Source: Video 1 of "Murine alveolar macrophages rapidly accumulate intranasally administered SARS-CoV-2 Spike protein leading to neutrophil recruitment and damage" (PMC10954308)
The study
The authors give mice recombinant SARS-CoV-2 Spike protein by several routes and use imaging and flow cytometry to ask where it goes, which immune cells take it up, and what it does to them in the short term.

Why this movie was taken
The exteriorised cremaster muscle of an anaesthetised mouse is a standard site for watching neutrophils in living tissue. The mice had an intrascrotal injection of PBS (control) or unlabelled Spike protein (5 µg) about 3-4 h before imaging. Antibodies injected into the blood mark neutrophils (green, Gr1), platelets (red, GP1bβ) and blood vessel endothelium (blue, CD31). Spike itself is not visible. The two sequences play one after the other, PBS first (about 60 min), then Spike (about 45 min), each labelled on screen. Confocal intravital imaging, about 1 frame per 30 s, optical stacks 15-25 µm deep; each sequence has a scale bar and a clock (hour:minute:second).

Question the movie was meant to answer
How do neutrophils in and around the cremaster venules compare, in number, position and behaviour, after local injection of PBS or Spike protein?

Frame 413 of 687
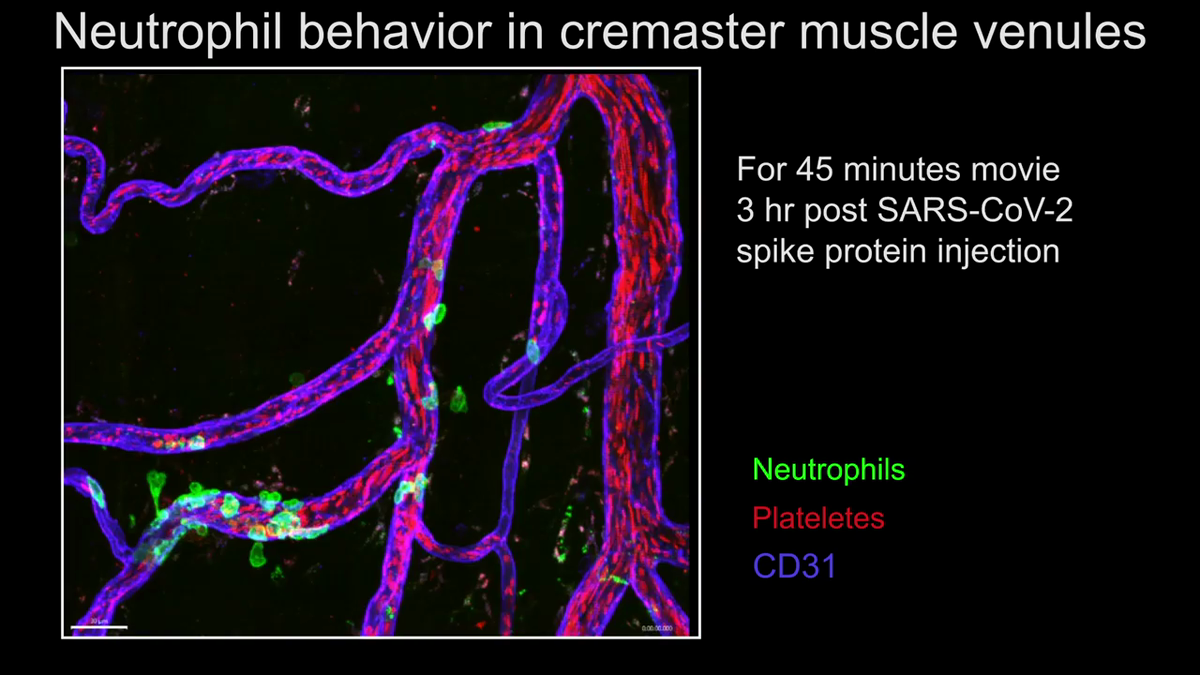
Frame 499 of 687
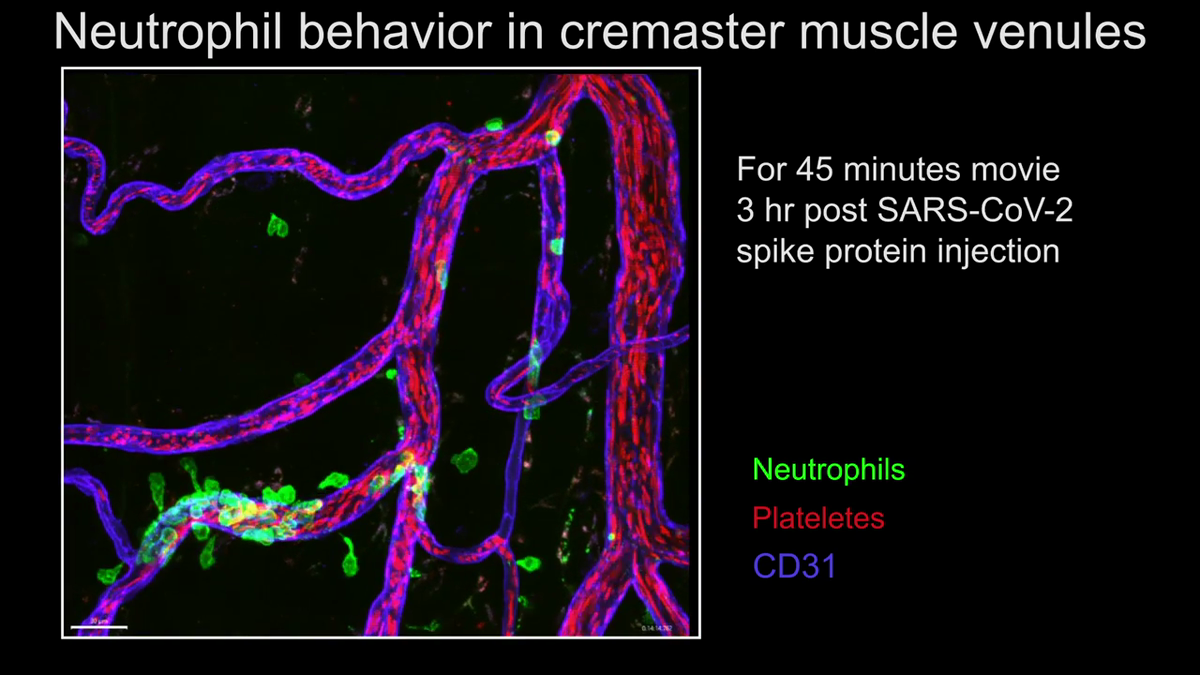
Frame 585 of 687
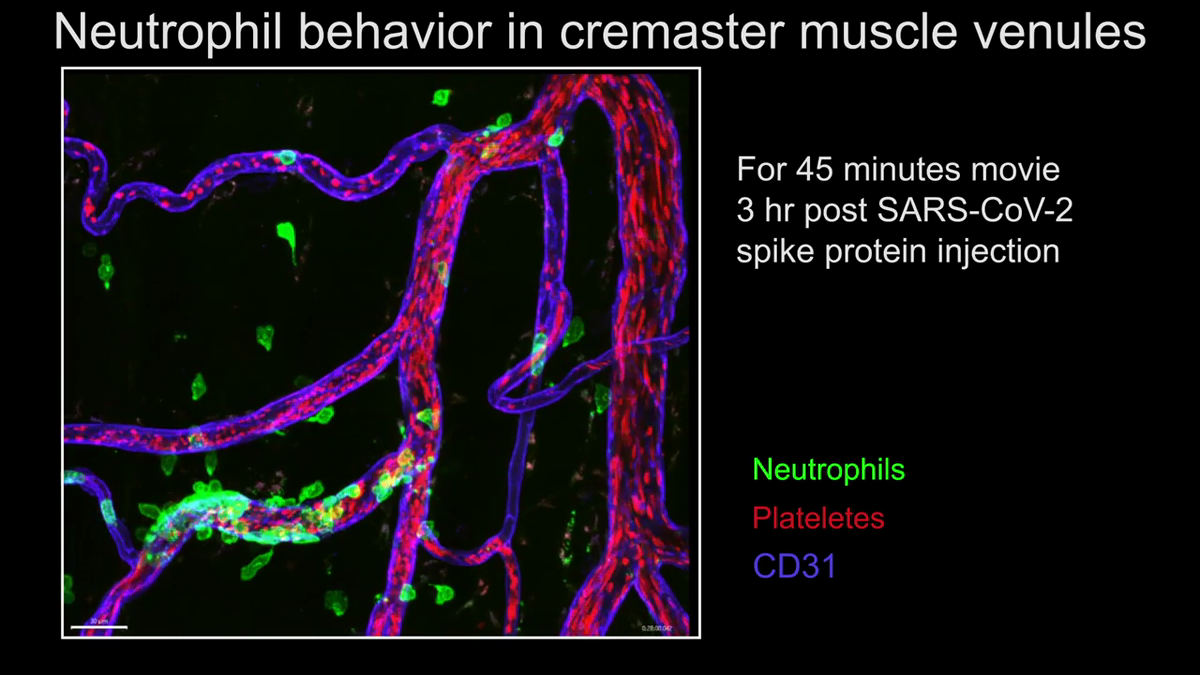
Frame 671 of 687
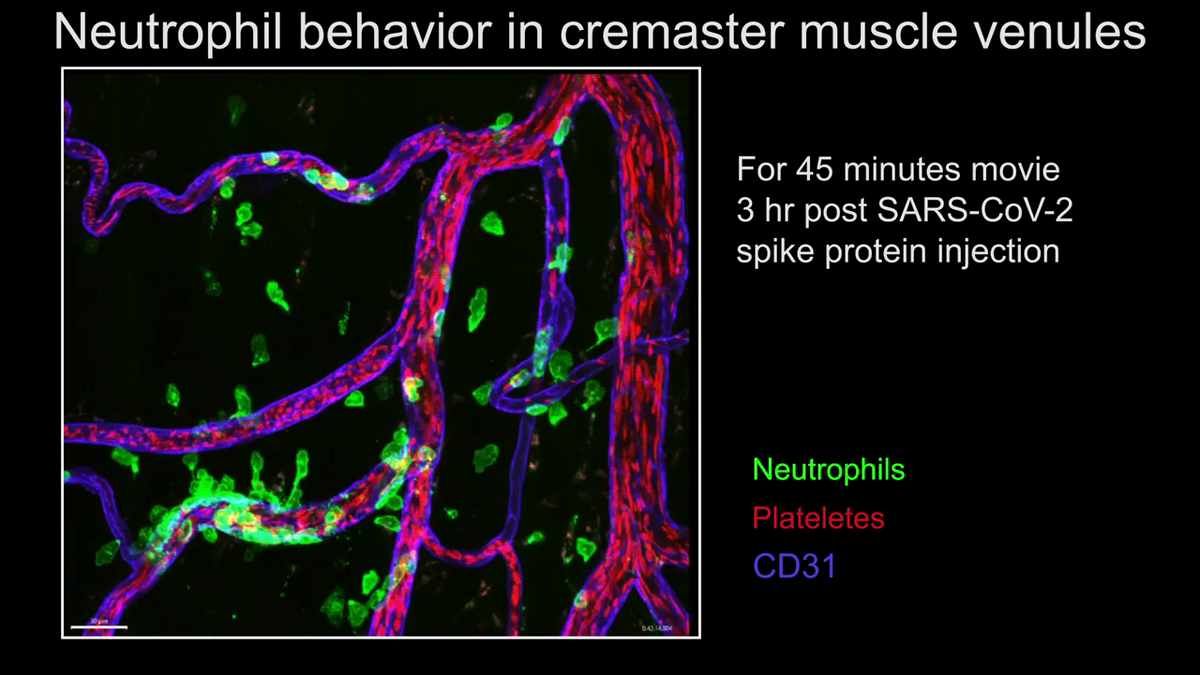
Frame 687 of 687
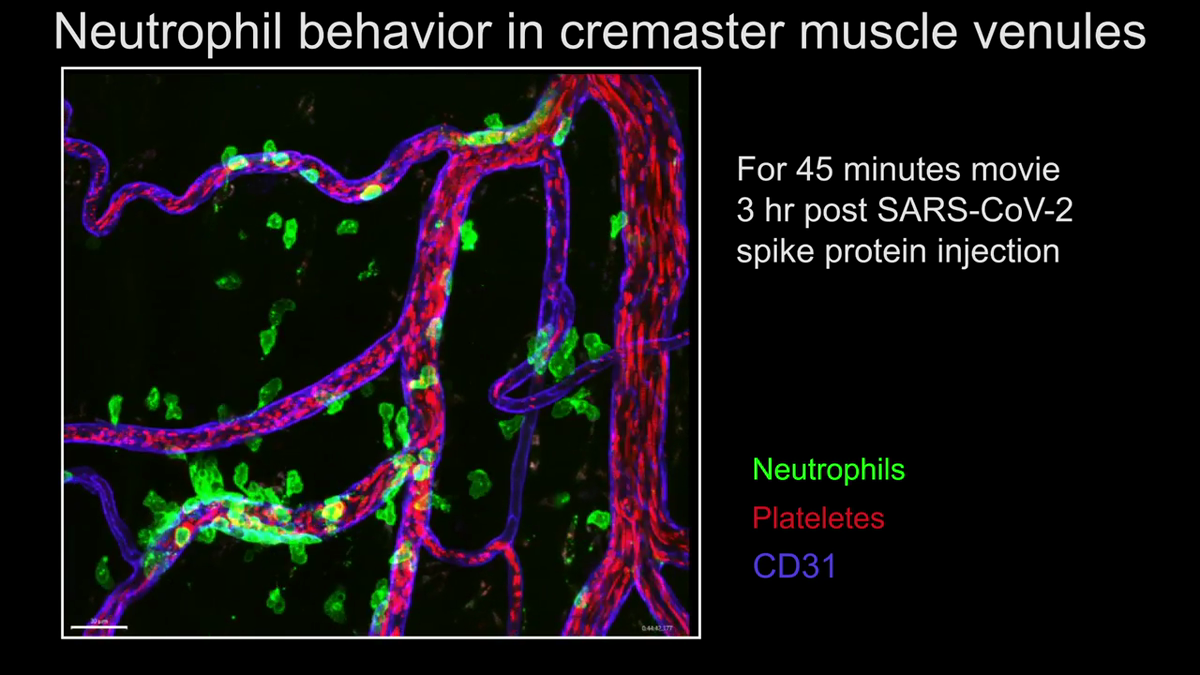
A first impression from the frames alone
Several Gr1-positive bodies in the muscle look like dotted ghosts rather than smooth, outlined cells. A cell beside the trunk becomes a ring of Gr1 dots near frame 549. Similar speckled bodies of about cell size appear elsewhere at about frames 608, 628, 647, 667-671 and 687, next to smooth, intact neutrophils. No comparable tissue ghosts stand out after PBS, but only two cells emigrated there. Recurrence makes a single odd cell less likely. Death or fragmentation after exit, capping and internalisation of the Gr1 antibody, or uptake of neutrophil remains by unlabelled macrophages are all possible. A cell only grazing the edge of the optical stack could also look dotted. The notes describe only the first case.

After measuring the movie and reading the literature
Two dotted "ghosts" are probably live crawling cells
In the one Spike-injected muscle filmed, the repeated dotted "ghosts" come down mainly to two bodies that were already patchily labelled at or near a vessel before entering the tissue and that moved rather than fell apart, so a dotted outline alone does not show a broken neutrophil; what type of white blood cell they are is untested.

No marker here tests cell type, death or DNA, and everything rests on one Spike field. Within that limit, the "ghosts" are real but fewer than they seemed.

Among isolated tissue bodies that could be segmented, the two dotted cells made up 1 of 4, 1 of 12, 2 of 15 and 2 of 17 in four frames. The ring near frame 549 crawls to the side venule, passes across it at 585-593 and is the central dotted body until the end. After crossing it travels 139 um, 87 um net, at a median 8.8 um/min; static structures gave 0 and 2.9 um/min. It is distinctly patchy: lowest or near-lowest fill throughout and the most uneven interior in 3 of 4 frames. Before that it was a small bright cap at the trunk wall.

The second body starts as dots in or on the trunk at 609-627, emerges, and is across a capillary by 641. Once in tissue it barely moves, 9 um net at 3.8 um/min, close to the static jitter. So both bodies were patchy before or on entering tissue, but only one is clearly motile there.

The first body meets a neutrophil at 525-537. Its green was 15,000-19,000 units before, 19,100-21,900 just after and lower later. Most label was already present; a modest transfer is not excluded, and saturation blurs the comparison. Both dotted bodies are dim compared with ordinary cells, but so are several other bodies.

Other sightings differ: a core-and-halo cell probably at the stack edge, a beaded trail, and static structures. A PBS neutrophil leaving focus dims to a blur.

In PBS I found one dim dotted body, creeping inside a venule at 8.8 um/min, with no signal in the off-target disc in 12 of 12 frames. None was seen in PBS tissue, where few cells emigrated. So Spike dependence is neither shown nor excluded.

The nearest paper opened notes that Gr-1 binds Ly6C as well as Ly6G and that injected antibodies may be internalised. Weakly labelled monocytes, or neutrophils with clustered antibody, both fit. The source counts fragments only at 24 h with IL-1beta and says Ly6G where the Methods say Gr-1; its supplement for this experiment gives only cell counts. Video 2's many static dots may well be debris. The lesson is narrow: in two followed cases, a dotted Gr1 outline did not begin as breakup in the tissue.

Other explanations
Death or fragmentation after exit: patchy label precedes tissue entry in 2 of 2, and A/B crawls 139 um. About 0.08 for A/B, 0.15 for C; more plausible for Video 2's static dots, which were not tested.
Antibody capping/internalisation in a neutrophil: fits cap-to-dots in A; needs a cytosolic reporter to separate from a monocyte. About 0.3.
Uptake of neutrophil material: A touches a neutrophil at 525-537 and is 19,100-21,900 just after against 15,000-19,000 before, where saturation hides some signal. A modest gain is not excluded, but most label was there already; C was dotted first. As the main source, about 0.1; earlier uptake in blood is not excluded.
Edge of stack: A/B and C keep sharp dots for many minutes, while a PBS cell leaving focus becomes a dim blur, 1 example. About 0.03 for these two; likely for the 639-669 body.
Repeated or compressed frames: repeats inflate apparent duration but were removed.

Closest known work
PMC5742122 (opened), nearest: anti-GR1 binds Ly6C and Ly6G and helps tell classical monocytes and neutrophils from patrollers; injected antibodies may be internalised; patrolling at ~9 um/min in kidney and mesenteric venules. Same: antibody caveat and speed of the PBS body. Differs: by its account GR1 marks classical monocytes and neutrophils, so speed alone does not make our bodies patrollers; dotted cells entering tissue were not in the passages read. What is left as new: two followed examples in this movie.
PMC9358840 (opened): neutrophils carry punctate endothelial membrane after transmigration, with Ly6G polarised there. Same: patchy surface at exit. Differs: puncta are endothelial.
PMC5962688 and PMC7662115 (search abstracts only): Gr-1+ cells other than Ly6G+ neutrophils; monocytes leaving cremaster venules.

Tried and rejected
Automatic nearest-blob tracking lost several cells; replaced by keyframe-guided centroids, which also tracked one smooth cell in only 2 acquisitions. Exact conservation of label through contact, my earlier argument, is weakened: a per-frame series shows a small rise and then a fall, with saturation beforehand. C's label in the vessel cannot be compared with that in tissue: it reads 2,400-8,400 or 200-2,700 depending on how platelet signal is handled. First population segmentation returned 0 bodies because of a bad vessel mask and was fixed. First PBS centroids failed and were redone. Eight literature searches found no description of dotted Gr1 crawlers in cremaster.

